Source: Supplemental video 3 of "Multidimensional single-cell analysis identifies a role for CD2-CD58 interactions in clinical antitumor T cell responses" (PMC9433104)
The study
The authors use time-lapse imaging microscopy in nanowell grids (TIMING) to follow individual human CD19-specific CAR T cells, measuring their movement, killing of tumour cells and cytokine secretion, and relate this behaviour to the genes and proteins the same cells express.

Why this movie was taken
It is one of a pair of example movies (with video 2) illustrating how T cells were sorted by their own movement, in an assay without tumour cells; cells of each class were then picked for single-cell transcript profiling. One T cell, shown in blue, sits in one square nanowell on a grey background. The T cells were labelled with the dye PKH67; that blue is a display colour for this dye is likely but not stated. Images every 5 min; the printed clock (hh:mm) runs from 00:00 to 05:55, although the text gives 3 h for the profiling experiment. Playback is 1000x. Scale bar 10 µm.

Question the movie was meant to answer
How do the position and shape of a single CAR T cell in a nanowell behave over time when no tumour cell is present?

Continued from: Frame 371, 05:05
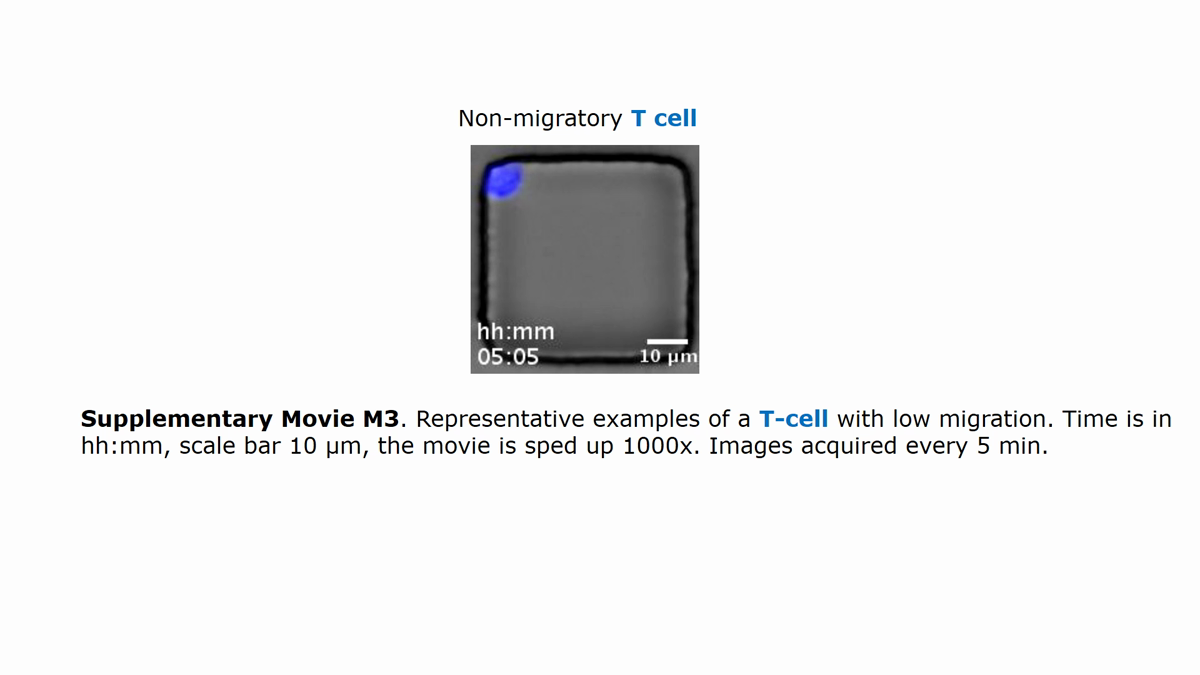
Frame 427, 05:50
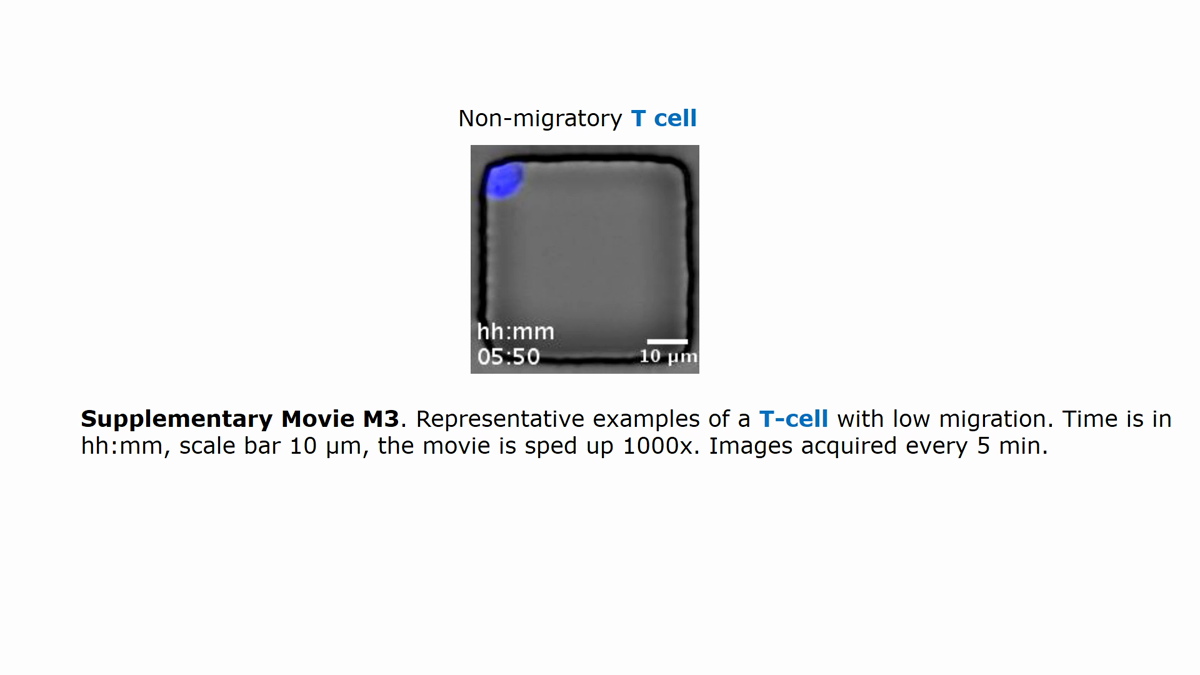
The CAR T cell makes its farthest spread along the end wall, then eases back, all within its corner. It is compact at 05:10. By 05:15 its edge has advanced about 1.3 µm along that wall in a single 5-min step, while its lower end has drawn up by about 0.6 µm, leaving a slanted oval. It holds this reach to 05:25 and loses half or more of it by 05:35. The edge advances partway again at 05:40, then settles by 05:50 close to where it was at 05:05, with the flank fuller again.

As at 03:20, gain at one end is matched by loss at the other with no change in projected area, so a shift of cytoplasm under unequal cortical tension, perhaps with weak actin-driven spreading, or a roll, explains it better than focus. The spread lasted 10 to 15 min and built no leading edge on the open floor. A small dark spot near the lower flank, seen in transmitted light, cannot be identified.

After nearly 6 h, the cell's shape still fluctuates in an intact, unblebbed outline while it keeps its corner. That fits viable low motility, but viability was not tested and the corner may help hold the cell.

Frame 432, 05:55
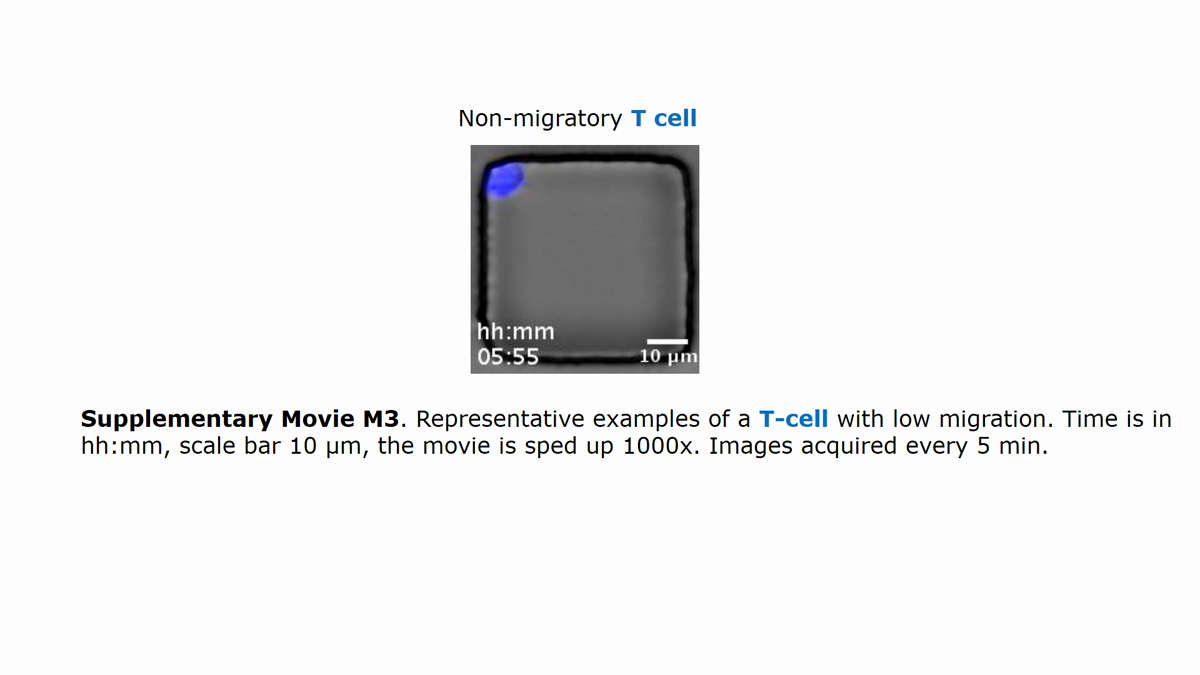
The CAR T cell ends the movie in the corner where it began, with only a small change in these last 5 min. Its free side is slightly more angular, with a blunt bend partway down and a straighter lower flank; the edges shift by about 0.5 µm or less and both wall contacts persist. A small change in cortical tension, or in tilt or focus, would be enough to explain this. The dark spot near the lower flank is no longer distinct and the cell looks streakier in transmitted light, which again fits changing thickness or focus better than a fixed structure.

Across nearly 6 h, the cell has fluctuated among compact, wall-supported shapes without forming a visible leading edge or leaving the corner. Beneath those reversals it has turned slowly: its lower end is about 3 µm nearer the corner than at the start, it reaches about 2 µm farther along the end wall, and its centre has moved about 2 µm. Probably its cortex stays mildly active without the stable front–rear polarity needed for crawling, though a slow roll could give the same turn. One cornered cell cannot separate weak intrinsic drive from retention by the walls, and its intact outline suggests but does not prove viability.

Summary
A T cell crawls when actin pushes out a lasting front and myosin II contracts the rear; without that polarity, cortical activity changes its shape but not its place. This CD19-specific CAR T cell, with no tumour cell to engage, stayed in one corner of its nanowell from 00:00 to 05:55, touching the same two walls. Its free edge usually shifted by about 0.5 µm between images. It alternated between rounder forms (01:55, 04:00, 05:00) and lopsided ones fuller beside the end wall (01:50, 02:15, 04:20). Faster excursions of 1 µm or more stood out: a stretch along the side wall from 03:00 to 03:10, its withdrawal with spreading along the end wall by 03:20, and another end-wall spread at 05:15. No leading edge onto the open floor was seen.

Beneath these reversals the cell slowly turned: its lower end finished roughly 2.5–3 µm nearer the corner, its end-wall reach about 2 µm farther out, and its long axis about 30° away from the side wall. Uneven cortical tension and weak spreading probably drove this, but a slow roll could too.

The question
The cell's position stays almost fixed while its shape changes modestly. Its centre typically moves about 0.2 µm between images and ends about 2 µm from its start, mostly as its body redistributes. It begins longer along the side wall (00:00, 00:45) and later becomes more compact and slanted toward the end wall (04:20, 05:55), while its projected area falls by only about 5%. In the paired high-migration movie (video 2), an isolated T cell moves about 5–6 µm between images, becomes elongated, and leaves again after bringing one end close to a corner. That cell also rounds up for about 15 min at a time, so roundness alone is not lasting immobility; nearly 6 h in one place is more telling.

The movie answers clearly for this cell's outline at 5-min sampling, but only partly for the wider question. It shows one cell, chosen as low-migration, without height, and cannot separate weak motile drive from retention by the corner. The label is shown near its display ceiling, so it gives the outline but little about the interior.

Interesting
1. The cell slowly turns its long axis away from the side wall while keeping its corner. This could mean weak polarity or changing adhesion, or just rolling. I am fairly sure of the net change, unsure of its cause. Three-dimensional imaging with an F-actin reporter and fixed membrane landmarks would separate these.

2. The cell repeatedly returns to a form fuller beside the end wall. The corner may stabilise this shape, or the cell may keep a hidden polarity. I am moderately sure of the recurrence, less of its meaning. Round wells, non-adhesive walls and imaging of the centrosome and myosin II would test it; releasing the cell onto open floor would test retention.

3. The cell's two ends tend to seesaw: when one advances along its wall the other usually draws back, and each deviation fades within about 15 min. This argues against focus change as the main cause and fits a cortex that is active but uncoupled from locomotion, though rolling or passive motion could do the same. I am fairly sure of the seesaw, unsure of its cause. Faster imaging with a viability dye, myosin or actin inhibitors and fixed-cell controls would test it; adding a chemokine or CD19-bearing target would show whether motility can be recruited.

